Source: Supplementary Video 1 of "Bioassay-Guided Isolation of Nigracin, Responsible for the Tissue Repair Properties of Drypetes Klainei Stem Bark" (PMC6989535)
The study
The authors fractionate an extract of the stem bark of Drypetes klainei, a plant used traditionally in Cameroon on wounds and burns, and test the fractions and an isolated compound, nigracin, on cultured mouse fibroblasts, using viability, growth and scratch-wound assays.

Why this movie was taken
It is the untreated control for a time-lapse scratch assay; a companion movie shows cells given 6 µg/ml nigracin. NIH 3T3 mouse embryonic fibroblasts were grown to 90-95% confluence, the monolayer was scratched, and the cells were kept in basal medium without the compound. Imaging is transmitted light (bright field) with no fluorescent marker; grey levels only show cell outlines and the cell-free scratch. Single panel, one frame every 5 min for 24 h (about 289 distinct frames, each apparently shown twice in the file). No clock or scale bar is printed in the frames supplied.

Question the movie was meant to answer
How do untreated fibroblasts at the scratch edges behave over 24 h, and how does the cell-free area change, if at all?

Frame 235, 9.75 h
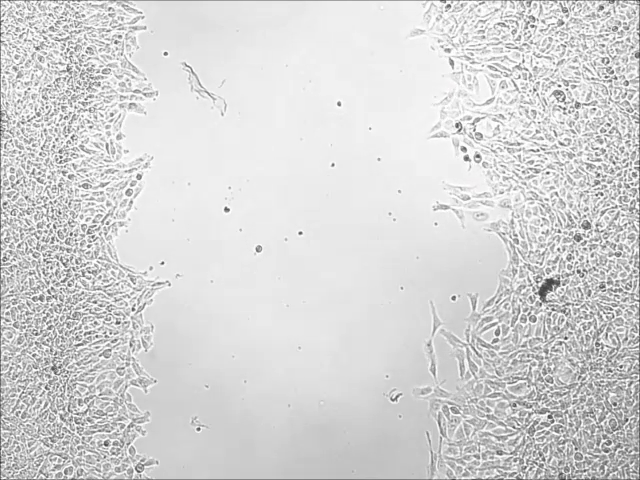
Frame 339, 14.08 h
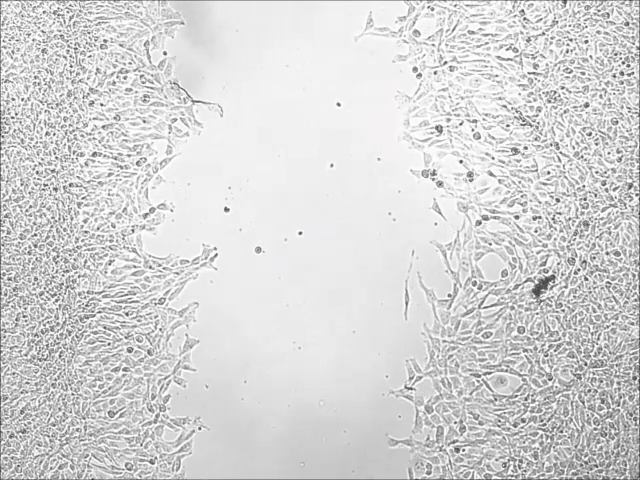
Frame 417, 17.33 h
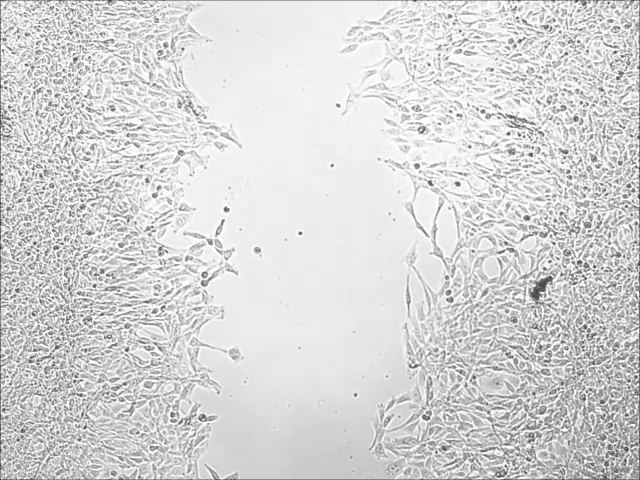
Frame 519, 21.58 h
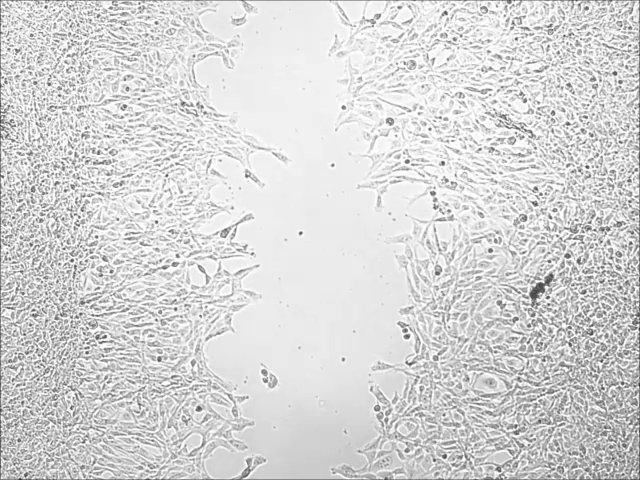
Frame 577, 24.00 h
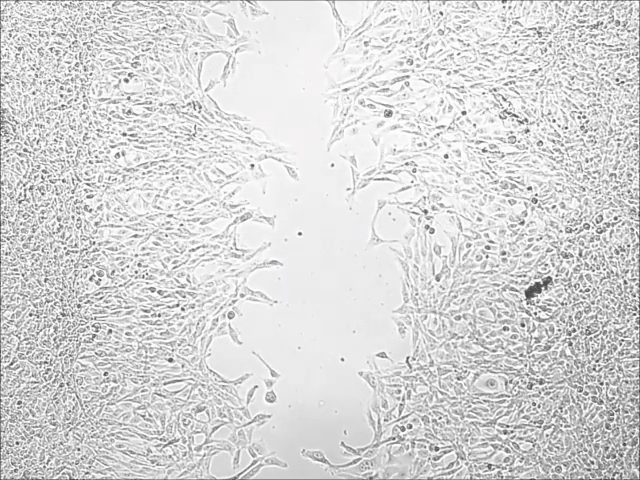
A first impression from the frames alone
A sharp, nearly stationary boundary separates packed cobblestone cells from stretched streaming cells close to the original wound line. Seen: from about 12-14 h the left sheet splits into a dense zone of small polygonal cells and a zone of long, parallel, loosely packed cells. The boundary barely shifts up to 24 h and lies a little gapward of the original cut, while the front moves far ahead. On the right, dense cells also begin near the original edge. The kymograph beside the clump shows moving texture early and flatter tracks after about 17 h. So the stretched state seems mostly confined to newly colonised ground and does not keep spreading back, which qualifies my earlier remark that polarisation spread deeper. Inference: the intact sheet may stay jammed, or the boundary may be a record of the scratch, because scraping can remove or alter deposited matrix and cells on the cleared dish would then behave differently. Many sheets show a density or motion wave that travels backward; an arrested boundary would be unusual.

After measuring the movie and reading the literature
Packed and stretched zones meet near the wound
In one untreated scratch wound there is a clear step between packed and stretched cells near the old cut, but on one side it is carried along by the slowly moving cells and on most of the other side it creeps back into the sheet, so it does not behave like a fixed mark left by the scratch.

When a packed fibroblast sheet is scratched, which cells fill the gap, and does the rest loosen too? The first reader saw a sharp, nearly stationary line between packed and streaming cells near the original cut and suggested jamming or a memory of the scraped surface.

First, what could not be tested: cause. There is one untreated movie with two edges, no cell counts, no matrix stain, no barrier control, and the only companion movie is drug-treated.

The line itself is real. Alignment of cell texture rises by about 0.2 over 3-6 pixels on the left, better fitted by a step than by a slope; on the right it is weaker and broader. The detector recovers synthetic steps to within 1.4 px. It is a step in alignment; a step in density was not shown.

It is not stationary. From 12 to 23.5 h the left line moves gapward by 15 px [9-19] in 4 of 4 row bands, and the right line moves away from the gap by 18 px [8-27] in 3 of 4. Compared with the flow of the tissue, which reproduced the displacement of the dark clump, the left line travels with the cells (+4 px [-3 to 9]) and traces to the heaped lip at time zero. The right line passes 35 px [21-48] through the tissue, although one of four bands simply co-moves. So the stretched state does spread back, slowly, along most of the right edge.

A fixed scratch memory fits poorly: in 4 of 4 left bands packed cells end 18-40 px beyond the original edge, on scraped plastic, and in 3 of 4 right bands aligned cells lie on unscraped ground. The nigracin movie, also scratched, shows no coherency step by the same fit (0 of 1), though it has weaker features of other kinds near its right edge.

The most economical account is ordinary. At both edges a strip starting within roughly 20-25 px is drawn out three- to five-fold, whereas deeper tissue is stretched 1.1-1.5-fold. Mobile cells probably elongate along the flow while packed ones stay put. The companion sheet mobilises a similar strip but was already elongated, so no contrast appears; that role of starting packing is inferred and confounded. Velocity falls smoothly, so the sharpness itself is unexplained.

The paper reports closure only. An immobile bulk behind a thinned, moving margin is known (PMC5990758). Nuclear counts in matched-density wounds with and without heaped margins would show whether the lip matters.

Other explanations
(1) Fixed record of the scraped surface (about 10%). Against: in 4 of 4 left bands packed, unaligned cells end at 88-108 px, 18-40 px beyond the original edge (68-70 px) on scraped plastic; in 3 of 4 right bands the step ends on unscraped ground (536, 558, 552 against edges 524, 532, 544); Video 2, also scratched, shows none. For: all bands end within about 40 px of the edge; the fourth right band ends within 5 px of it (531 against 536). Matrix was not stained, so a partial influence is not excluded. (2) Material divide at the heaped lip (about 15%). For: 4 of 4 left bands co-move and trace to the lip. Against: 3 of 4 right bands do not co-move; the lip is thinner there but was not measured band by band. (3) Slow backward spread of unjamming. For: 3 of 4 right bands, 36-63 px through the tissue in 11.5 h. Against: 0 of 4 left bands; left, if anything, lags gapward (+4 px, not significant). It may coexist with the best account. (4) Optical artefact (about 3%). Against: images flat-fielded, present at both edges, synthetic control recovered.

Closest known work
Nearest: PMC5990758 (opened, passages). Same: in expanding monolayers tissue far from the front keeps near-initial density and zero velocity while the margin thins and speeds up; crowding leads to jamming. Differs: proliferation-inhibited strips released without a scratch; velocity, density and backward waves measured; no alignment step described in what I read. What is left as new: only that in one scratched 3T3 field the margin of the aligned zone is sharp, and its motion relative to cells differs between the two edges. PMC8478414 (opened, passages): rat embryonic fibroblasts turn compact inside and align radially at the pattern boundary; confined patterns, and explicitly contrasted with NIH-3T3. PMC4208362 (opened, passages): 3T3 scratch over 24 h, leading edge only. PMC8064576 (opened, passages): scratch and barrier in endothelium, two-phase closure; no interior boundary in passages read. PMC13290391, PMC11378474: abstracts only, not opened.

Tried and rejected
Against or complicating my reading: (a) texture contrast gave no sharp step after 12 h (sigmoid widths 34-60 px on the left), and a Fourier length scale was 0.20-0.23 in both sheets, so density difference is unproven. (b) Velocity is a smooth ramp; its left half-maximum moved from 48 to 112 px between 4 and 23 h, the right went 552 to 512 and back to 528. (c) In Video 2 a directional index (not coherency) changes near 438-449 px on the right at 12-23.5 h (R2 0.78-0.85), with the opposite sense (bulk more horizontal than margin), and a texture-frequency measure changes near 507-529 px (R2 0.87-0.93, line 0.73-0.82); thus Video 2 lacks this step, not every spatial structure. Some Video 2 single bands reach R2 0.5-0.67 with small amplitudes of either sign at scattered positions. (d) One of 4 right bands contradicts recession. (e) My earlier 37 px figure for the right is replaced by 35 px [21-48]. (f) The first PIV run timed out after the first movie; Video 2 was rerun on a coarser grid.

